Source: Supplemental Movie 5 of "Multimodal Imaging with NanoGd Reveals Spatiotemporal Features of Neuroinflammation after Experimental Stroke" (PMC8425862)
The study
The authors permanently block the middle cerebral artery of mice, inject a fluorescent gadolinium nanoparticle (NanoGd) intravenously one day later, and follow it by MRI and by two-photon microscopy of the living brain, to learn what underlies the MRI signal.

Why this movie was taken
It belongs to the two-photon recordings of three cortical areas (extralesional, border zone, ischemic core). This one is from the border zone, the area around the lesion core, in an anaesthetised CX3CR1-GFP/+ mouse imaged through thinned skull. Green: GFP in CX3CR1-expressing cells (microglia and monocyte-derived macrophages). Red: NanoGd's fluorophore; autofluorescence or green bleed-through can add to it. Yellow: overlap. Single panel, 2D time-lapse from drift-corrected Z-stacks taken every minute; field about 420 µm wide, depth 50–150 µm. Imaging was about 8 h or 28 h after injection; which applies here is not stated. Arrows and arrowheads are the authors' marks. Scale bar length not given.

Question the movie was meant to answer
What do CX3CR1-GFP cells look like and how do they move in this area, and where is the nanoparticle relative to them?

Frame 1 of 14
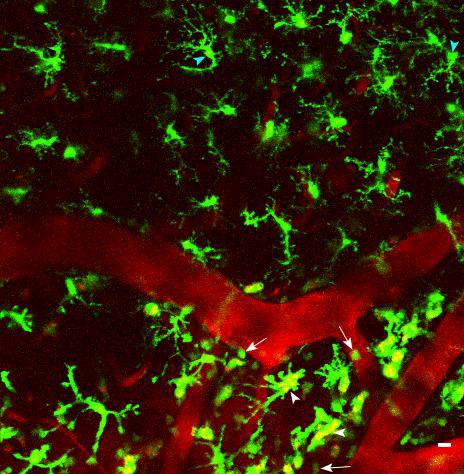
This is mouse cortex at the edge of an infarct, where resident microglia and blood-derived phagocytes meet around surviving vessels. In healthy cortex, microglia hold spaced territories and probe them with fine, constantly moving processes. After ischemia they thicken and retract these, while monocytes cross vessel walls and become macrophages. CX3CR1-GFP marks both populations, so only shape, position and motion can hint at identity. The movie asks how these cells move and which of them carry NanoGd.

NanoGd still fills the large branching vessel and smaller ones, so the particle remains in the blood hours after injection; flow cannot be judged from one frame. On one side of the large vessel, spaced microglia keep small bodies and delicate branches with little NanoGd signal, a near-surveillant state. On the other side, the tissue is more reactive: cells have stout, blunt-ended processes or are round and compact, and many crowd beside vessels. NanoGd overlaps GFP in several of these, including a round cell next to the large vessel, which is probably an infiltrating monocyte or macrophage. Yet a large, thick-branched cell nearby shows little NanoGd, so reactive shape alone does not predict loading. The overlap suggests uptake, though bleed-through, autofluorescence or cells lying over vessels could contribute.

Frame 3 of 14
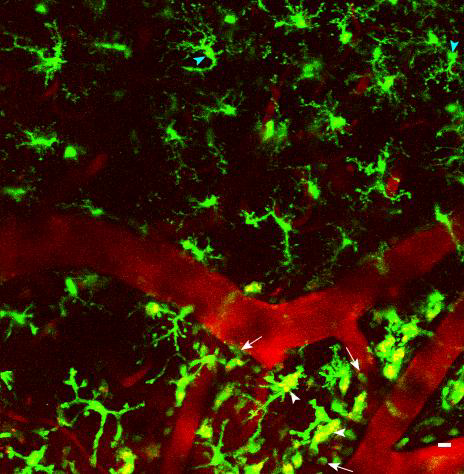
Two kinds of motion now separate. In about two minutes, a small round GFP cell travels roughly 20 µm along the side branch of the large vessel. Near 10 µm/min, this is far too slow for free blood flow but matches monocytes crawling on endothelium in other vascular beds, so it is probably a blood-derived cell patrolling or seeking an exit. Whether it is inside the lumen or just outside the wall is unresolved, and its overlap with NanoGd may partly come from the vessel beneath. Two other small cells, beside the large vessel and in the lesion-side cluster, shift less and change brightness, perhaps by changing depth.

The big branched cell on the lesion side instead keeps its body fixed, lengthening one process while reshaping blunt tips on others, as a microglial cell remodels its actin to probe tissue. So thickened microglia here remain motile at their tips. The plump NanoGd-overlapping cells barely move, and no new loading is visible.

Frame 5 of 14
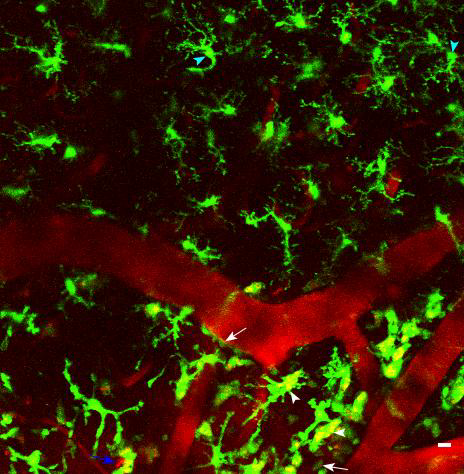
The small wall-associated cells keep travelling, which strengthens the case for crawling. The marked cell beside the large vessel moves about 15 µm in two minutes and now lies stretched along the wall, so it is no longer one of the slower cells. Elongation suggests adhesion and traction, but not which side of the endothelium it occupies. The cell on the side branch advances for another minute, then can no longer be followed; it may have changed depth, reached a neighbouring cell or detached.

The large branched microglia again moves only its arms: it loses a forked tip and a curved side branch while one process becomes a longer, single, beaded arm. Simultaneous retraction and extension fit active remodelling rather than simple withdrawal. Across the large vessel, microglia stay anchored and change mainly at fine tips.

A newly marked NanoGd spot with little GFP appears beside a plump double-positive cell near a capillary. It could be leaked particle or a GFP-negative carrier; uptake is not shown.

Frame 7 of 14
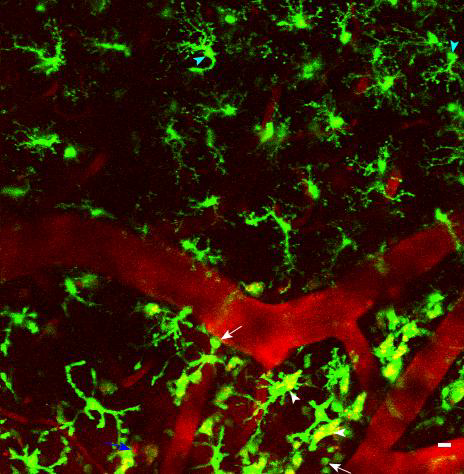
The marked cell on the large vessel stops travelling and rounds up: it stays beside the side-branch opening while its stretched profile becomes a compact body just outside the NanoGd-filled edge. This could be a pause in crawling or a step into the perivascular space; the 2D view does not settle that.

The GFP-poor NanoGd spot appears to move too. It crosses the plump double-positive cell, overlapping it after one minute, and reappears on the far side nearly 20 µm away. If it is the same object, that displacement makes static leakage less likely and favours a carrier cell with little GFP, possibly a neutrophil or GFP-low monocyte. The overlap is not proof of transfer.

The big branched microglia draws in one lower arm steadily, by roughly 12–14 µm in each of the two minutes, so about a third of the arm is left, while its long arm bends and grows a sideways tip of roughly 15 µm. Steady withdrawal of one arm during growth of another, around an anchored body, means it is redirecting its search rather than migrating. The marked plump cells and the more ramified microglia across the vessel hold position.

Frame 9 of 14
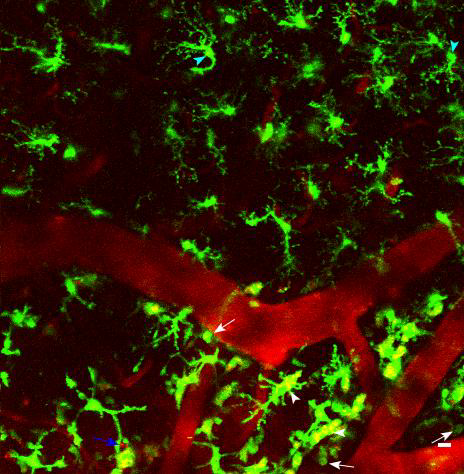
Several small cells are now on the move around the vessels. The marked cell on the large vessel travels again, so the earlier stop looks more like a pause in crawling than a completed exit. It stays compact but shifts about 9 µm over two minutes, settling back against the NanoGd-filled edge; which side of the endothelium it occupies remains unresolved. A compact double-positive body appears at the large vessel's opposite margin and in the last minute steps about 8 µm along and onto the NanoGd-filled vessel. Another brightens at a small vessel on the ramified side, and a dim GFP cell comes in from the edge of the field beside a third vessel. Crawling-speed steps fit arriving leukocytes better than depth change alone.

The big branched microglia gives up its recent sideways tip within a minute, so that redirection was brief probing. It finishes withdrawing the shrinking lower arm, and its long arm becomes a broken string of swellings. A further lower arm fills out into a continuous process that meets a neighbouring cell at 7 min, then loses its far part a minute later. Another arm thins and still reaches the plump double-positive cell. The GFP-poor NanoGd spot shifts about 12 µm to that meeting point. This may be contact with a carrier cell, but neither engulfment nor transfer is shown. Ramified microglia across the vessel remain anchored.

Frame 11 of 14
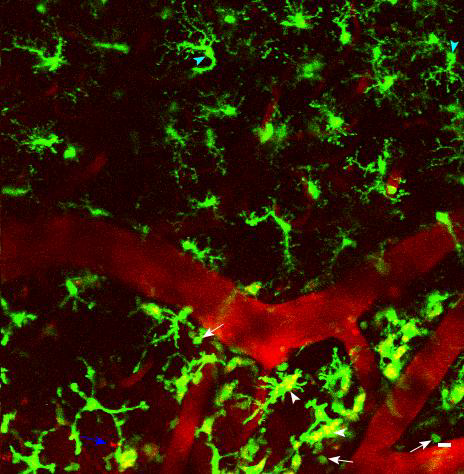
Leukocyte-like cells crawl on both sides of the field. The compact double-positive body from the large vessel's margin keeps going, about 8 µm in each minute on a straight course over the NanoGd-filled vessel. Its GFP fades sharply while its NanoGd signal stays above the surrounding plasma, so it is probably a particle-carrying leukocyte crawling on the vessel; whether inside or outside the lumen is unresolved, and a change of depth could explain the fading. A second compact double-positive cell shifts about 8 µm down a small vessel on the ramified side, so this traffic extends beyond the reactive cluster. The dim cell by the other vessel travels about 20 µm, mostly in the first minute, and brightens. The marked cell on the large vessel instead moves away from the wall, about 9 µm in two minutes, and now lies clear of the NanoGd-filled edge beside a branched microglia. This favours movement through perivascular tissue, although no wall crossing was captured.

The GFP-poor NanoGd spot holds its contact for a minute, then moves roughly 8 µm away, stretched out. The encounter was transient, without visible engulfment, which again fits a motile carrier.

The big microglia keeps its body fixed: one arm briefly sprouts lobes that consolidate into a bulb, another extends a thin filament beyond its swelling, and a lower arm becomes more continuous. Ramified microglia stay anchored.

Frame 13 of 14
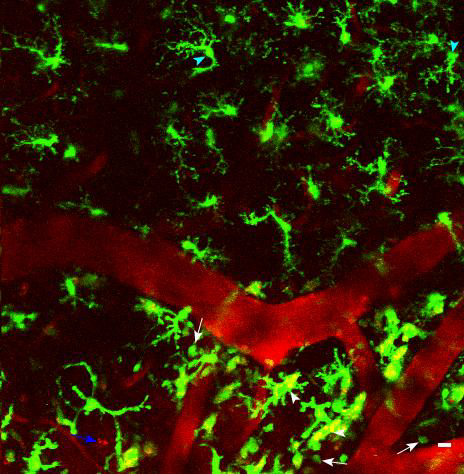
Small leukocyte-like GFP cells keep migrating through the tissue while the microglia stay in place. The marked cell near the large vessel travels about 10 µm more, fastest in the first minute, and rounds up against a branched cell beside the side branch, supporting an extravascular position. The marked cell by the other vessel also shifts about 10 µm, and an unmarked compact GFP cell appears in the lesion-side cluster. The double-positive cell in the ramified side's small vessel stops advancing: it reaches the vessel wall in the first minute and stays there, dimmer, against a branched microglia. This looks like arrest at the wall, though exit is not shown. In the last minute a compact double-positive body also appears at the pointed bend of the large vessel.

The GFP-poor NanoGd spot moves roughly 10 µm farther from the microglial arm, again without engulfment.

The big microglia shortens a lower arm while its upper arm grows into a long hook over both minutes, its tip advancing about 10 µm in the second. A thin capillary below the cell, clearly filled with NanoGd at the start of the movie and faint two minutes ago, becomes bright again. Nearby vessels keep their signal, so its NanoGd filling may have fluctuated, as in a passing blockage; a small depth shift cannot be excluded. The marked plump cells keep their NanoGd overlap and position.

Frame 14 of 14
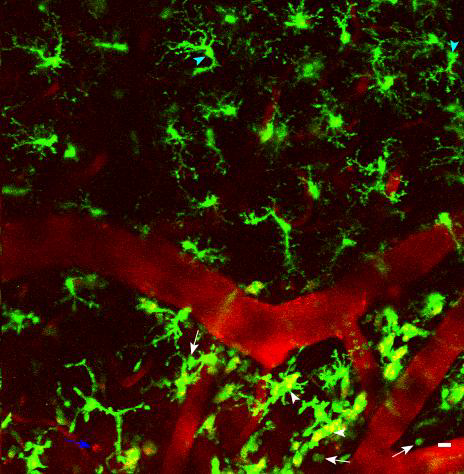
The last minute keeps the same division of labour: small leukocyte-like cells travel, while microglia hold their bodies and move their arms. The marked cell near the large vessel shifts about another 10 µm and presses against the branched cell until their GFP outlines merge. This fits a cell migrating through tissue, but overlap in depth cannot be told from true contact. The other marked small cells barely move. The double-positive cell at the ramified side's small vessel leaves its place at the wall while GFP brightens about 7 µm further along, probably the same cell creeping on. The double-positive body at the bend of the large vessel is gone after a single frame. A GFP body with little NanoGd brightens about 20 µm along the wall, but similar bodies appeared there earlier, so the two need not be the same cell.

The big microglia keeps its hooked arm at almost full length, so that extension is more than a momentary probe, and a short new branch grows beneath its body. The GFP-poor NanoGd spot moves roughly 8 µm farther away and becomes compact, again like a motile carrier.

The plump marked cells keep their NanoGd overlap and the ramified microglia stay in place. Across the movie, NanoGd stays in vessels and overlaps mainly lesion-side cells and a few small cells on vessels; uptake itself was never captured.

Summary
At this infarct border, two kinds of GFP-positive cell share tissue around NanoGd-filled vessels: anchored microglia that search with their arms, and small, probably blood-derived cells that travel. Between 0 and 2 min, a round cell moves about 20 µm along a side branch. Another cell follows the large vessel, elongates by 4 min, pauses and rounds up near 6 min, then leaves the wall by 10 min and merges in outline with a branched cell at 13 min. If it is one cell throughout (it is faint at 3 min), its path of roughly 60 µm fits crawling followed by movement through tissue, although no wall crossing was captured. From 7 to 11 min a double-positive body crosses the face of the large vessel at a steady 8 µm/min, and another moves down a small vessel on the ramified side and stops at its wall. Meanwhile a large lesion-side microglia keeps its body fixed while extending, beading and retracting its arms. Ramified microglia across the vessel change mainly at fine tips. From 4 min, a GFP-poor NanoGd spot passes a plump double-positive cell, meets a microglial arm near 8–9 min and moves away. Plump double-positive cells stay in place, and no new loading is seen.

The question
The movie answers this partly. Shape and motion are clear: ramified, anchored microglia lie on one side of the large vessel, with thick-branched, plump and compact cells on the other (frame 1). Frames 1–5 and 8–14 show small cells travelling while microglial bodies stay put. NanoGd remains in vessels throughout and overlaps mainly plump or compact lesion-side cells, including the marked stationary ones, plus a few small cells on vessels. The large branched microglia, with GFP at least as bright on the display, shows only about half the NanoGd-channel signal of the marked plump cells, so bleed-through alone is an unlikely source of their overlap; autofluorescence remains possible. One moving spot has little GFP (frames 5–14). Not resolved are whether overlap means internalised particle, when uptake occurred, whether vessel-associated cells are luminal, and which GFP cells are monocyte-derived.

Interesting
1. *Mobile NanoGd carriers, one with little GFP.* The GFP-poor spot's stepwise travel argues against static leakage and suggests a neutrophil or GFP-low monocyte, so some NanoGd signal may come from cells this reporter misses. The body crossing the large vessel keeps NanoGd signal above the plasma as its GFP fades, so particle may also arrive already inside blood cells. Its pace is close to the 9–10 µm/min listed for patrolling monocytes in lung and kidney [PMC8485030]. Confidence is moderate for carriers and low for identity. Test with in vivo Ly6G labelling or a CCR2 reporter.

2. *A sharp change in cell state across one vessel.* Ramified and reactive cells lie on opposite sides within about 100 µm and keep this arrangement for 13 min. The vessel could mark a boundary in perfusion or injury, or be a site of leukocyte entry. A lesion-side capillary that fades near 9–10 min and is bright again at 12 min hints at unstable filling, though a depth shift could do the same. The pattern is clear; the cause is a guess. Test by mapping capillary flow, hypoxia and neuronal death in the same field.

3. *Fast rebuilding of thick microglial arms.* One cell draws in a lower arm at roughly 12–14 µm/min between 4 and 6 min, and later grows a long hooked arm that is still there at the end, without an obvious target. This could be searching or stress-related beading; depth shifts may exaggerate it. Confidence is moderate. Test with faster volumetric imaging and P2Y12 blockade.

